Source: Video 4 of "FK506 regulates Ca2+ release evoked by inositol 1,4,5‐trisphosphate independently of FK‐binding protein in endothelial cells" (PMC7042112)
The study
The authors image calcium in endothelial cells of arteries from male Sprague-Dawley rats, and use drugs to test which calcium-release channels of the internal store (IP3 receptors, ryanodine receptors) work there and how immunosuppressant drugs affect them.

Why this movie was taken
Caffeine, a ryanodine receptor activator, makes intact arteries contract and shifts the cells, so patches of endothelial cells were separated from the smooth muscle of the aorta. One patch is shown in a single panel, in raw grayscale. Cells are loaded with the calcium dye Cal-520 (brighter when calcium rises). Solutions are perfused by gravity: salt solution (labelled Baseline), then acetylcholine (50 nM in the video legend, 1 µM in the matching figure), then caffeine (10 mM), about 500 s each, with a wash before caffeine. Contrast is matched throughout. Recorded at 10 frames per second; the printed clock appears to restart for each solution. Scale bar 10 µm.

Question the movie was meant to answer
Does calcium in these cells change under each solution, and if so, in which cells and how?

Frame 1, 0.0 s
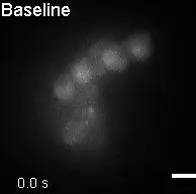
This is a small patch of endothelial cells, freed from the aortic smooth muscle so that any calcium signal should be their own and caffeine-driven contraction cannot move them. About four rounded cells, each roughly 10 µm across, lie in an arc, with dimmer, less distinct cells trailing from one end. In the artery wall they would be flattened into a sheet; rounding is probably a result of isolation.

Endothelial cells keep cytosolic calcium low by pumping it into the endoplasmic reticulum and out across the plasma membrane. From other work, acetylcholine acts on muscarinic receptors, phospholipase C makes IP3, and IP3 receptors open to release stored calcium, which drives nitric oxide production and vessel relaxation. Caffeine instead sensitises ryanodine receptors, so it should empty the store only if the cells have working ones. Acetylcholine thus tests whether the cells and store are competent, and caffeine tests for the second channel.

In salt solution, the cells hold a dim, fairly diffuse Cal-520 signal with no cell strikingly bright, consistent with low resting calcium. The four arc cells outshine the others, but dye loading, thickness and focus could explain that, so each cell must be judged against its own baseline. One frame cannot show whether spontaneous release is occurring.

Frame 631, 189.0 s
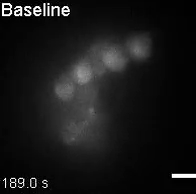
The patch stays at rest: over about three minutes in salt solution no cell shows a clear change in Cal-520 signal, so leak of calcium into the cytosol is probably being balanced by the pumps that return it to the store or expel it. Each of the four arc cells keeps its own brightness and place, and the dimmer trailing cells show no sustained rise either. The small bright points in those dim cells stay at fixed spots for the whole period. Local release events usually last a second or less, so these points are more likely dye trapped in organelles or concentrated in thicker parts of the cell.

The steady signal also suggests that the cells hold their dye and are not being disturbed by the flow, which gives a stable baseline for acetylcholine. The moments compared are about 30 s apart, so brief spontaneous transients between them cannot be excluded.

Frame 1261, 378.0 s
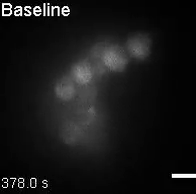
The patch stays essentially at rest in salt solution more than six minutes in, but one cell is not perfectly steady. The middle arc cell nearer the trailing cells brightens by about 5% from roughly 190 to 220 s, while its neighbours and the surrounding glow do not, and then falls back slightly below its earlier level. A rise confined to one cell that has not moved is probably a small spontaneous release or a brief excess of calcium entry over pumping, although a slight focus change remains possible. Other work describes spontaneous endothelial release that stays within single cells (PMC4836367). No cell shows anything approaching a full response.

Everywhere else Cal-520 signal only drifts downward by several percent, most in the bright point of the trailing cells. That fits slow bleaching, dye loss or focus drift, and gives no sign of the calcium overload that isolation damage would cause. The small point nearest the patch's far end becomes less distinct without its surroundings brightening, which also fits focus. Whether the stores are full is untested until acetylcholine arrives.

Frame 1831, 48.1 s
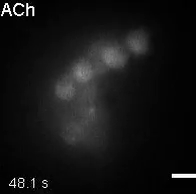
The patch finishes its salt-solution period at rest and does not yet visibly respond to acetylcholine: 48 s after the label changes, Cal-520 signal in the four arc cells and the dim trailing cells is still at its earlier level, so no large release from the store is apparent. Endothelial cells usually respond within seconds once acetylcholine binds, so the likeliest reason is that gravity perfusion has not yet delivered an effective concentration to the cells. Too few working receptors after isolation, or stores that are not full, would look the same so far, and a brief transient between samples could have been missed.

The outermost arc cell shifts by roughly 1–2 µm while the opposite end of the arc stays put. This began in salt solution, so it is probably flow or loose attachment rather than a drug effect. The faded point in the trailing cells is distinct again without any cytosolic rise, which supports a focus or compression effect.

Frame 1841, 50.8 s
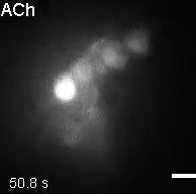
The first endothelial cell has now answered acetylcholine: the arc cell next to the dim trailing cells goes from resting level to saturated Cal-520 signal within 2.7 s, while the other three arc cells stay far below saturation. This cell therefore has working receptors and a filled store, and the earlier silence was probably mostly delivery delay. So steep a rise, filling the whole cell, suggests regenerative release: IP3 opens some IP3 receptors, and the calcium they release sensitises their neighbours. Calcium entry may contribute, and saturation hides the true peak.

This cell was no brighter than its arc neighbours at rest, so resting brightness did not predict who would respond first. Cells probably differ in receptor number or IP3 production, as in intact endothelium, where cells range widely in acetylcholine sensitivity (PMC4836367), or the drug reached this one first. The trailing cells brighten no more than empty areas at the same distance, so their change is scattered light. The tissue between the two middle arc cells brightens about twice as much as scattered light would predict, so calcium is probably starting to rise there too. Whether that is a separate response or spread from the first cell cannot be told.

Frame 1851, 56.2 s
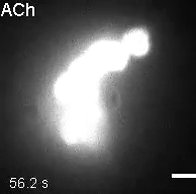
Acetylcholine has now recruited the whole patch: within 2.7 s of the first responder, the other three arc cells and most of the trailing cell area reach saturated Cal-520 signal, and they are still saturated at 56.2 s. The glow around the patch is scattered light, but the signal fills the cells' earlier outlines, including the separate outermost cell, so glow from the first responder cannot explain it. The trailing cells were therefore dim because of dye loading, thickness or focus, not because they could not respond.

Near-simultaneous recruitment fits each cell reaching its own IP3 threshold as acetylcholine builds up. IP3 or calcium passing through gap junctions could also contribute: the first cell and then the tissue between the middle cells led, but the rest switch on too close together to reveal a travelling wave.

The first cell has stayed high for about 5 s, so release, probably joined by calcium entry, is still outpacing or matching removal. Saturation hides peaks, early decline and differences between cells.

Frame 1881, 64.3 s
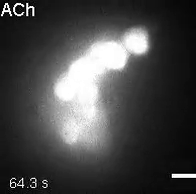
The patch is now past its acetylcholine peak, with calcium removal beginning to outpace release and entry although the drug is still labelled as present. The trailing cells leave saturation first, fading from their far end from 58.9 s and clearly by 64.3 s, while remaining well above rest. The outermost arc cell is just starting to dim. The other arc cells, including the first responder, remain saturated, but the shrinking glow around them suggests they are declining too.

This fall takes many seconds, whereas the rise took less than about 3 s. That fits explosive release followed by slower pumping into the store and out of the cell. IP3 receptors are probably also closing as high calcium inhibits them, and stores may be partly emptied; the movie cannot separate these.

The order need not mean faster recovery in the trailing cells: being dim at rest, they probably exceeded the saturation limit by less. Sustained calcium entry may be slowing the decline.

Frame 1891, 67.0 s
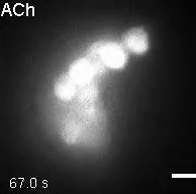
The cells are now clearing calcium across the whole patch while acetylcholine is still labelled as present, so release and entry no longer keep up with removal. In 2.7 s the trailing cells nearest the arc leave saturation, and those at the far end dim further. The outermost arc cell has fallen clearly below its earlier level, and the arc cell at the opposite end is losing saturation around its rim. The two middle arc cells remain saturated, but the bright bridge between them has faded, which supports the earlier inference that they are declining too.

The bright centres need not mean that calcium lingers there: a rounded cell is thickest in the middle, so its rim drops below the camera limit first. Decline at both ends of the patch probably reflects each cell's own pumps, together with waning IP3 receptor release, rather than a recovery wave. No cell is visibly back at rest, so some release or entry probably continues.

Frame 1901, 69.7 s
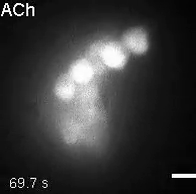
The endothelial cells keep lowering their cytosolic calcium with acetylcholine still labelled as present, and the two middle arc cells now show the decline directly. In 2.7 s their saturated cores shrink by roughly 1–2 µm and greyer rims appear around them, confirming the fall that was earlier inferred from their fading glow. The outermost arc cell is now below saturation throughout. The opposite end cell keeps only a small bright centre, and the trailing cells dim to a more even, intermediate level.

No cell visibly rises again, so there is no sign yet of the repeated calcium oscillations that acetylcholine can evoke in other endothelial preparations. Pumping into the store and out of the cell is probably outpacing a waning release. The outermost cell falls while its neighbour stays saturated, which could reflect independent clearance, but more dye or thickness in the neighbour would look the same. The signal remains well above rest everywhere, so recovery is incomplete.

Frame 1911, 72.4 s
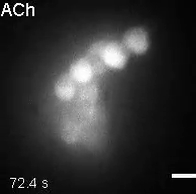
The endothelial cells continue to clear calcium without interruption, with acetylcholine still labelled as present. The cell at the end of the arc opposite the outermost one has lost its last saturated centre, so Cal-520 signal is now below the camera limit in both end cells. The two middle arc cells keep only smaller saturated cores with wider grey rims, and the outermost and trailing cells dim a little further.

This gradual fall in every cell suggests that pumping into the store and across the plasma membrane is steadily outpacing waning IP3 receptor release. Cal-520 binds calcium tightly, so at high calcium its signal probably falls more slowly than calcium itself. No cell has returned to rest or visibly rises again.

As the glare fades, the bridge between the middle cells remains as a fairly even grey area with an edge of its own. It may therefore include an out-of-focus cell that also responded, and not only scattered light.

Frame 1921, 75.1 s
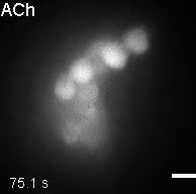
The last two saturated endothelial cells, the middle pair of the arc, have now cleared enough calcium to bring their Cal-520 signal almost entirely below the camera limit. Their flat white cores give way within 2.7 s to a graded, mottled signal that is brightest at the centre. The opposite end cell and the trailing cells dim by similar amounts, and the outermost cell and the bridge between the middle cells fall somewhat faster. All cells remain well above rest about 24 s after the first response, so removal is winning only gradually. Continued IP3 receptor release or calcium entry is probably slowing the fall, as is the dye's tight calcium binding.

From here, further decline or a second rise should be readable in nearly every cell. The middle cells are still the brightest, but dye content and thickness could explain that without higher calcium. No cell rises again. The bridge keeps its own shape and was among the first places to brighten, so it probably contains an out-of-focus cell, although scattered light contributes.

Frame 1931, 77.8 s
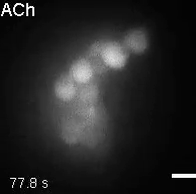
The endothelial cells are still removing calcium with acetylcholine labelled as present, and with every cell now below the camera limit, their different rates of recovery become readable. Over 2.7 s the two middle arc cells and the cell at the end of the arc beside the trailing cells each lose roughly a quarter of their remaining rise in Cal-520 signal. The outermost cell loses about half of its remainder, so it is clearly the fastest of the arc.

Saturation cannot explain this difference, so the outermost cell probably pumps faster or has less residual release or calcium entry. It is set slightly apart from the others, so calcium may equalise with them poorly through gap junctions, but dye nonlinearity or a focus shift in this loosely attached cell could contribute.

The trailing cells dim by a similar modest fraction to most of the arc, and one of their fixed points stands out again at its resting position. This is probably static dye showing through as the surrounding cytosol falls, rather than new release. No cell rises again, and all remain above rest.

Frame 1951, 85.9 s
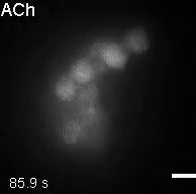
The endothelial cells carry on removing calcium together with acetylcholine still labelled as present. Over 8 s the two middle arc cells fade steadily from near-white to mid-grey, and the end cell beside the trailing cells, the bridge and the trailing cells dim in parallel. With no pause or rebound, uptake into the store and export across the plasma membrane are probably still outpacing a reduced IP3 receptor release.

The fall in each cell is close to exponential, with a time constant of about 5–7 s in most cells and about 4 s in the outermost one, which is already back at its resting level. Clearance rates therefore differ only modestly, so most cells probably share similar pumping and similar residual release or entry. The dye's tight binding may flatten real differences.

A rounded cell and the fixed point emerge among the trailing cells as the surrounding signal falls. Neither brightens, so this is not new release.

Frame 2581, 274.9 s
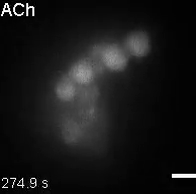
The endothelial cells have moved from one shared calcium response to repeated rises in several individual cells, with acetylcholine still labelled as present. The first decline ends at about 97–99 s, and a smaller rise across nearly the whole patch follows at 102–105 s. From roughly 125 s the middle arc cell nearer the trailing cells rises and falls about every 8 s. The bridge and the trailing cell closest to the arc also show sharp, repeated rises from about 130 s, which establishes the bridge as a responding cell. The outermost cell follows from about 150 s with rises about 11–12 s apart, strongest at 178–210 s. The end cell that responded first shows only slow, small changes.

These rises fit cycles of partial IP3 receptor opening, inhibition of the receptors by the calcium released, and refilling of the store by pumps and calcium entry. Most peaks do not line up, so coupling is weak. However, the outermost cell, bridge and other middle cell peak together at 253.3 s, and the end and trailing cells rise more slowly just after, so the cells sometimes act together. In intact rat arteries too, a first coordinated rise gives way to asynchronous oscillations (PMC4836367).

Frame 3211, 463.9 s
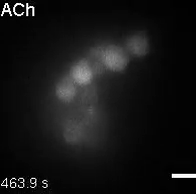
The endothelial cells keep releasing calcium in separate, repeated episodes late in the acetylcholine period, so stimulation continues without driving the patch as one. The middle arc cell nearer the trailing cells keeps its rhythm of about 8 s with no clear loss of size, so its store is probably being refilled before each opening of IP3 receptors. The bridge also keeps a rhythm of about 8 s, with peaks that mostly miss those of its neighbour, as expected for a separate, out-of-focus cell.

Other cells wane. The outermost cell makes its last closely spaced rises by about 299 s, rises once more at 361 s, then sinks to its lowest level around 420–430 s and recovers slightly. The trailing cell closest to the arc responds less often after about 370 s, with isolated rises at 404 and 448 s. These cells probably reach their IP3 threshold less often, or refill more slowly. The far trailing cells show a few brief rises, at 278, 375 and 448 s, so repeated release is not confined to the arc.

The other middle cell and the end cell that responded first hold a raised level, about 10–25% above rest, that declines slowly. That suggests sustained calcium entry or low, steady release; the small ripples in this middle cell follow the bridge closely enough to be mostly its light.

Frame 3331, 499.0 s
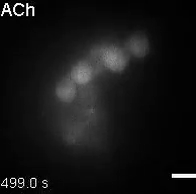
The endothelial cell in the middle of the arc nearer the trailing cells is still oscillating as the acetylcholine period ends. Its Cal-520 signal peaks at 463.9, 472.0, 480.1 and 488.2 s and is climbing again at 499.0 s, so it completes a cycle about every 8 s, as it has for the past six minutes.

Each peak stays well below the saturating first response and the signal returns near its resting level between peaks, which fits brief, partial store release through IP3 receptors. Calcium then probably inhibits the receptors, and pumps refill the store before the next opening. A rhythm this regular after so long suggests that calcium entry is replacing whatever the cell exports.

The bridge rises at 466.6 and 474.7 s and then falters, and the outermost cell makes a small rise at 474.7–477.4 s. Both come when the oscillating cell is low or falling, which again suggests weak coupling. The end cell and the trailing cell closest to the arc stay nearly steady, and the other middle cell shows only small ripples. Focus could affect the outermost cell.

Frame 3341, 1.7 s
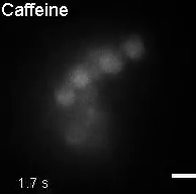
The endothelial cells have quietened across the unshown wash and start the caffeine period with lower Cal-520 signal. With acetylcholine removed, IP3 is probably falling, so its receptors close while pumps refill the store and expel the remaining calcium. The drop is general: most cells and the surrounding glow fall by very roughly 10–20%, and the middle arc cell nearer the outermost one by nearly 30%. Most cells are now below the level they had before acetylcholine, so much of the loss is probably bleaching, dye loss or focus during the wash rather than calcium alone. The extra fall in that middle cell fits the end of a raised calcium level, but it is not secure.

The arc cells have also shifted by about 2 µm and look softer, while the trailing cells move little, so loose attachment and focus probably account for some of the dimming. At 1.7 s, caffeine has probably not reached the patch, given the roughly 50 s delay with acetylcholine. This level is therefore the reference for caffeine, but the frame cannot show whether the stores have refilled.

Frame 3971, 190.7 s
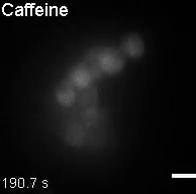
The endothelial cells give no caffeine response resembling the one to acetylcholine: through 190.7 s, well beyond the roughly 50 s that acetylcholine took to act, no cell shows a large or repeated Cal-520 rise, and the rhythm of about 8 s is gone. Its loss fits a rhythm that depended on acetylcholine and IP3.

Two weak rises do occur across the whole field, at about 18–21 s and 56–61 s. They add only a few percent to each cell but proportionally more to the empty area beside the patch, so the light probably comes from out of focus rather than from the arc cells. The first precedes the expected arrival of caffeine; the second falls close to it, so a small response in a hidden cell cannot be excluded. The end and trailing cells then dim by about 5–10% by 100 s, probably from focus, dye or falling resting calcium.

In cells with working ryanodine receptors, 10 mM caffeine usually empties the store within seconds. These same cells released calcium strongly to acetylcholine, so the likeliest reading is that they have too few functional ryanodine receptors to produce a detectable release. Incompletely refilled stores remain an alternative. Caffeine can also inhibit IP3 receptors, as shown in pancreatic cells (PMC5284483).

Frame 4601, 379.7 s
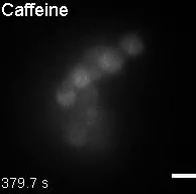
The patch still shows no large calcium response after more than six minutes in caffeine, but one cell is not silent. The middle arc cell that oscillated under acetylcholine brightens by about 5–10% at 280–290 s, fades, and brightens by a similar amount again from about 368 s. The rises are confined to that cell and it does not shift, so they are probably small, slow releases or surges of calcium entry, although slight focus changes remain possible. They resemble in size and pace the single rise this cell made in salt solution, so they need not be caused by caffeine, and they lack the sharp cycles of about 8 s seen in acetylcholine.

No other arc or trailing cell shows a distinct rise. The longer wait makes a delayed response to slow drug delivery less likely. If caffeine were draining the store too slowly to produce a spike, store-operated calcium entry might be expected to lift the resting level, and no such lift appears. This strengthens the reading that functional ryanodine receptors are scarce or absent here. It does not show that the stores are full, which would need a second acetylcholine challenge.

The outermost cell shifts by less than 1 µm, probably because of its loose attachment.

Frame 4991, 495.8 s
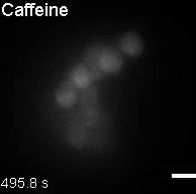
The endothelial cells finish the caffeine period without a large calcium response: from 379.7 to 495.8 s the arc, bridge and trailing cells keep their Cal-520 signals nearly level. The middle cell that oscillated under acetylcholine settles back from its last small rise and varies by only a few percent. A rhythm like the one it showed in acetylcholine would be obvious here, so its absence is real.

Across the movie, these cells rest almost quietly in salt solution, release calcium together and then individually under acetylcholine, and show no comparable release in caffeine. The simplest reading is that their store opens mainly through IP3 receptors, with few or no functional ryanodine receptors. Intact rat carotid endothelium behaves alike: caffeine evoked no calcium rise there, and ryanodine did not alter the acetylcholine response (PMC4836367). The movie alone cannot prove this, because no later acetylcholine challenge shows that the stores had refilled, and no caffeine-responsive cell confirms that the drug was active.

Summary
Endothelial cells keep cytosolic calcium low by pumping it into the store or out of the cell, and acetylcholine is known to release stored calcium through IP3 and its receptors. In salt solution the patch stayed quiet, apart from a weak rise in one middle arc cell at about 190–220 s. In acetylcholine, nothing visible happened by 48.1 s, probably because of delivery delay. One arc cell then reached saturated Cal-520 signal by 50.8 s, and nearly the whole patch followed by 53.5 s. The steep rise suggests regenerative IP3 receptor release. From 58.9 s removal began to win, and calcium fell until about 97–99 s, with time constants of about 4–7 s. A smaller shared rise came at 102–105 s. From roughly 125 s several cells oscillated, mostly out of step: one middle arc cell and the bridge about every 8 s, and the outermost cell about every 11–12 s until it waned after 300 s. The middle cell was still oscillating at 499.0 s, probably through repeated partial release and refilling. After the wash, Cal-520 signal was lower almost everywhere. In caffeine no comparable release appeared through 495.8 s, consistent with few or no functional ryanodine receptors.

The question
The movie answers this clearly for large responses. Salt solution produced none. Acetylcholine raised calcium in all four arc cells and most or all of the trailing cells (50.8–56.2 s), then gave repeated rises in one middle arc cell, the outermost cell, the bridge and the nearest trailing cell. The other middle cell and the first responder mainly held a raised level. Caffeine produced no large or rhythmic rise in any cell.

It answers only partly for small events. The same middle cell made 5–10% rises in caffeine at about 280–290 s and from about 368 s, like the one in salt solution, so they are probably spontaneous. Faint field-wide rises at 18–21 and 56–61 s in caffeine probably came from out-of-focus light. The signal was checked every 2.7 s, so briefer events could be missed, and saturation hides the first peaks. It does not prove that ryanodine receptors are absent: store refilling and caffeine activity were not checked in this patch, and caffeine can inhibit IP3 receptors.

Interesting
First, shared recruitment gave way to oscillations with a different rhythm in each cell, yet some peaks coincided, as in several cells at 253.3 s. This could mean cell-specific IP3 receptor feedback with weak coupling. I am fairly sure of the rhythms, because the companion movie of intact endothelium in acetylcholine shows a similar period of about 7–8 s, but less sure of the cause. Gap-junction block and uniform IP3 uncaging would test it.

Second, one cell led the patch by up to a few seconds although it was no brighter at rest, and it then hardly oscillated. It may be more sensitive to acetylcholine, or the drug may have reached it first. Confidence is low from one trial; repeated low doses with reversed flow would show whether it always leads.

Third, the cell with the strongest oscillations is also the one that made small rises without acetylcholine. Its IP3 receptors may sit closer to threshold, or its store may be fuller. Confidence is low to moderate, because the rises are only 5–10% and slight focus changes are possible. Blocking IP3 receptors in salt solution, with a calcium-insensitive reference dye, would test this.

